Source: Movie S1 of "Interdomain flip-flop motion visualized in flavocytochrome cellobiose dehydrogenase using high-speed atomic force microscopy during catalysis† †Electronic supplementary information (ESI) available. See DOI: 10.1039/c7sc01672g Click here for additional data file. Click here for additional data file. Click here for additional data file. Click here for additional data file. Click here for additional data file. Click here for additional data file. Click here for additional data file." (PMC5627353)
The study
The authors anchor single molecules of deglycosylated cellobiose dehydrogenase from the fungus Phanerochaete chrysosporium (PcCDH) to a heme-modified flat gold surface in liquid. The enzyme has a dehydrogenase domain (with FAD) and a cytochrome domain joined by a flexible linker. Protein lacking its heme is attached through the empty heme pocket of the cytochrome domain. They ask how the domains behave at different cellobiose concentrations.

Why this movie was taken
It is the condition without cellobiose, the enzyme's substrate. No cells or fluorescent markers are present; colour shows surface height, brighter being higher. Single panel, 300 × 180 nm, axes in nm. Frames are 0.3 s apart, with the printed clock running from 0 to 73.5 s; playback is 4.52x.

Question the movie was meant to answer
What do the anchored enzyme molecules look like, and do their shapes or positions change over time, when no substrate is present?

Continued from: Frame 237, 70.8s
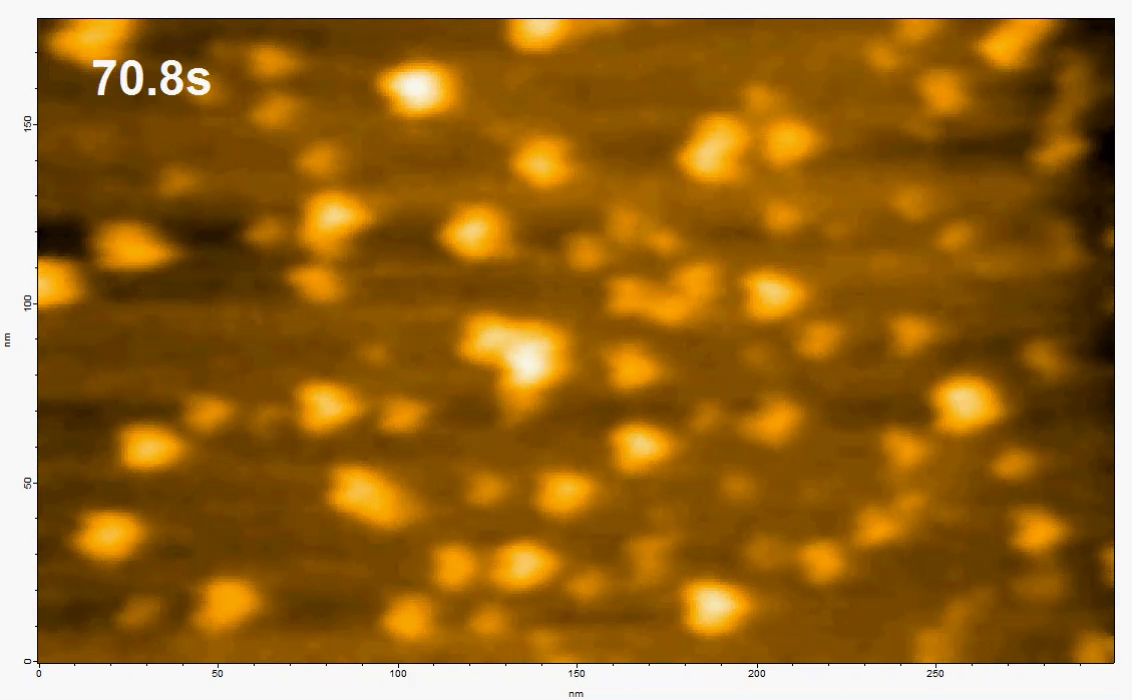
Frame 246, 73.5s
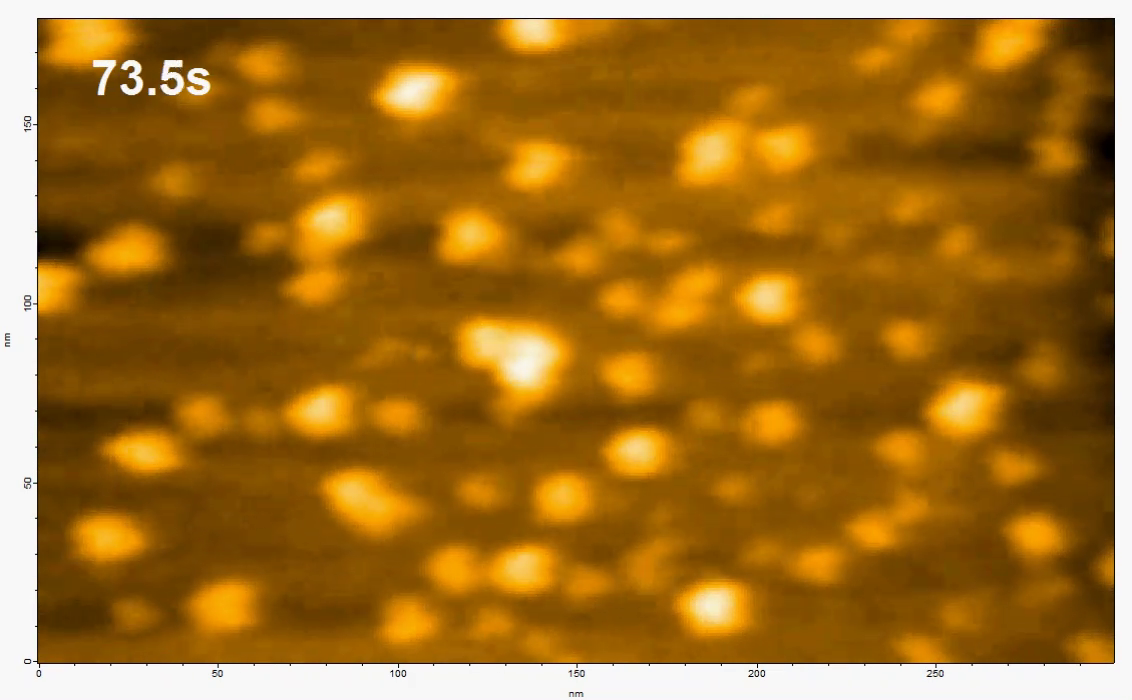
Without substrate, the enzymes end the movie as they began, anchored among the same neighbours and sharing about 1 nm of drift. Several well-separated molecules lean obliquely toward the upper right from about 72 s, including the one with small neighbours above and below. This is another turn of the rhythm, about 5 s long, that has run through the whole movie. Independent enzymes would not share it, so the scan causes it, and single-molecule outline changes of similar size cannot be read as domain motion.

The low particles near the lower-left corner and below the close pair persist, so both have probably settled. The patch left of the cluster stays faint and smears sideways by 73.5 s, as expected of one weakly held body. The left member of the upper-right pair ends broader, with its upper lobe still raised.

Over 73 s, the resting enzyme shows stable positions, a few lasting height changes in single particles, and no repeated domain opening at this frame rate. Whether turnover adds motion needs the movies with cellobiose.

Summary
Cellobiose dehydrogenase oxidises cellobiose at the FAD in its dehydrogenase domain and can pass the electrons through a flexible linker to the cytochrome domain. Here the cytochrome domain should be held by heme on the gold, leaving the dehydrogenase domain free to swing, but without cellobiose no electrons are being supplied. From 0 to 73.5 s the larger molecules kept their neighbours and spacing, while the whole field drifted by about 19 nm. Nearly every particle, low debris included, leaned and straightened about every 5 s, with timing set by its row in the scan, so this rhythm is an imaging effect. Beneath it, single particles changed height and stayed changed. The molecule near the lower-left corner dropped at 21.3–21.6 s and a tall one near the cluster at 22.8–23.4 s, while others rose at about 16–18, 25.5–28 and 31.5–33 s. Low, probably weakly held protein came and went: arrivals at 6.3, 12.3, 40.2 and 68.1 s, losses by 26.4, 48.0 and 61.2 s, and a patch left of the cluster that flickered from 59.7 s. A shared jump at 28.5 s reversed by about 31 s and was a scan or tip effect.

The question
The movie answers it partly. The molecules look like rounded bodies about 15–25 nm across, widened by the tip, and only a few show lobes. Their positions are stable: the 0, 24.6, 37.8, 64.5 and 73.5 s frames show the same arrangement apart from shared drift. Most of their shape flicker is the scan rhythm, and no molecule repeatedly opens and closes beyond it. What the movie cannot settle is whether each particle is one enzyme, whether lobes are domains or neighbours, or whether motion faster than 0.3 s occurs. X-ray scattering found open and closed forms of related fungal CDHs in solution even without inhibitor (PMC4507011), so a still image need not mean locked domains. Nor does the movie separate heme anchoring from nonspecific adsorption, or show that cellobiose changes anything. A similar rhythm of about 5 s appears in the authors' 50 μM cellobiose movie, so outline changes at that pace should not be credited to turnover.

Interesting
1. The small particle above one anchored molecule dropped within one frame at 28.5–28.8 s and partly recovered at 56.7–57.0 s at the same site. It may be a tethered body lying down and rising, or material lost and replaced. Confidence is low to moderate, because the drop coincided with the shared jump. Vary tip force, and see whether isolated cytochrome domain, lacking its partner, still does this.

2. Some molecules lost height for good and others gained it, without substrate. A dehydrogenase domain could be tipping down or up, or molecules could be leaving and joining stacks. The steps are clear, but their cause is uncertain. Measure height and volume before and after, at several forces and protein concentrations.

3. In the left member of the close pair, the upper lobe became about a quarter taller between about 47 and 51 s and stayed higher, a change that survives averaging over the rhythm. It may be a domain rising on its linker or a packed neighbour shifting. Confidence is low to moderate. Compare forward and reverse scans, faster frames, and a shortened-linker mutant.

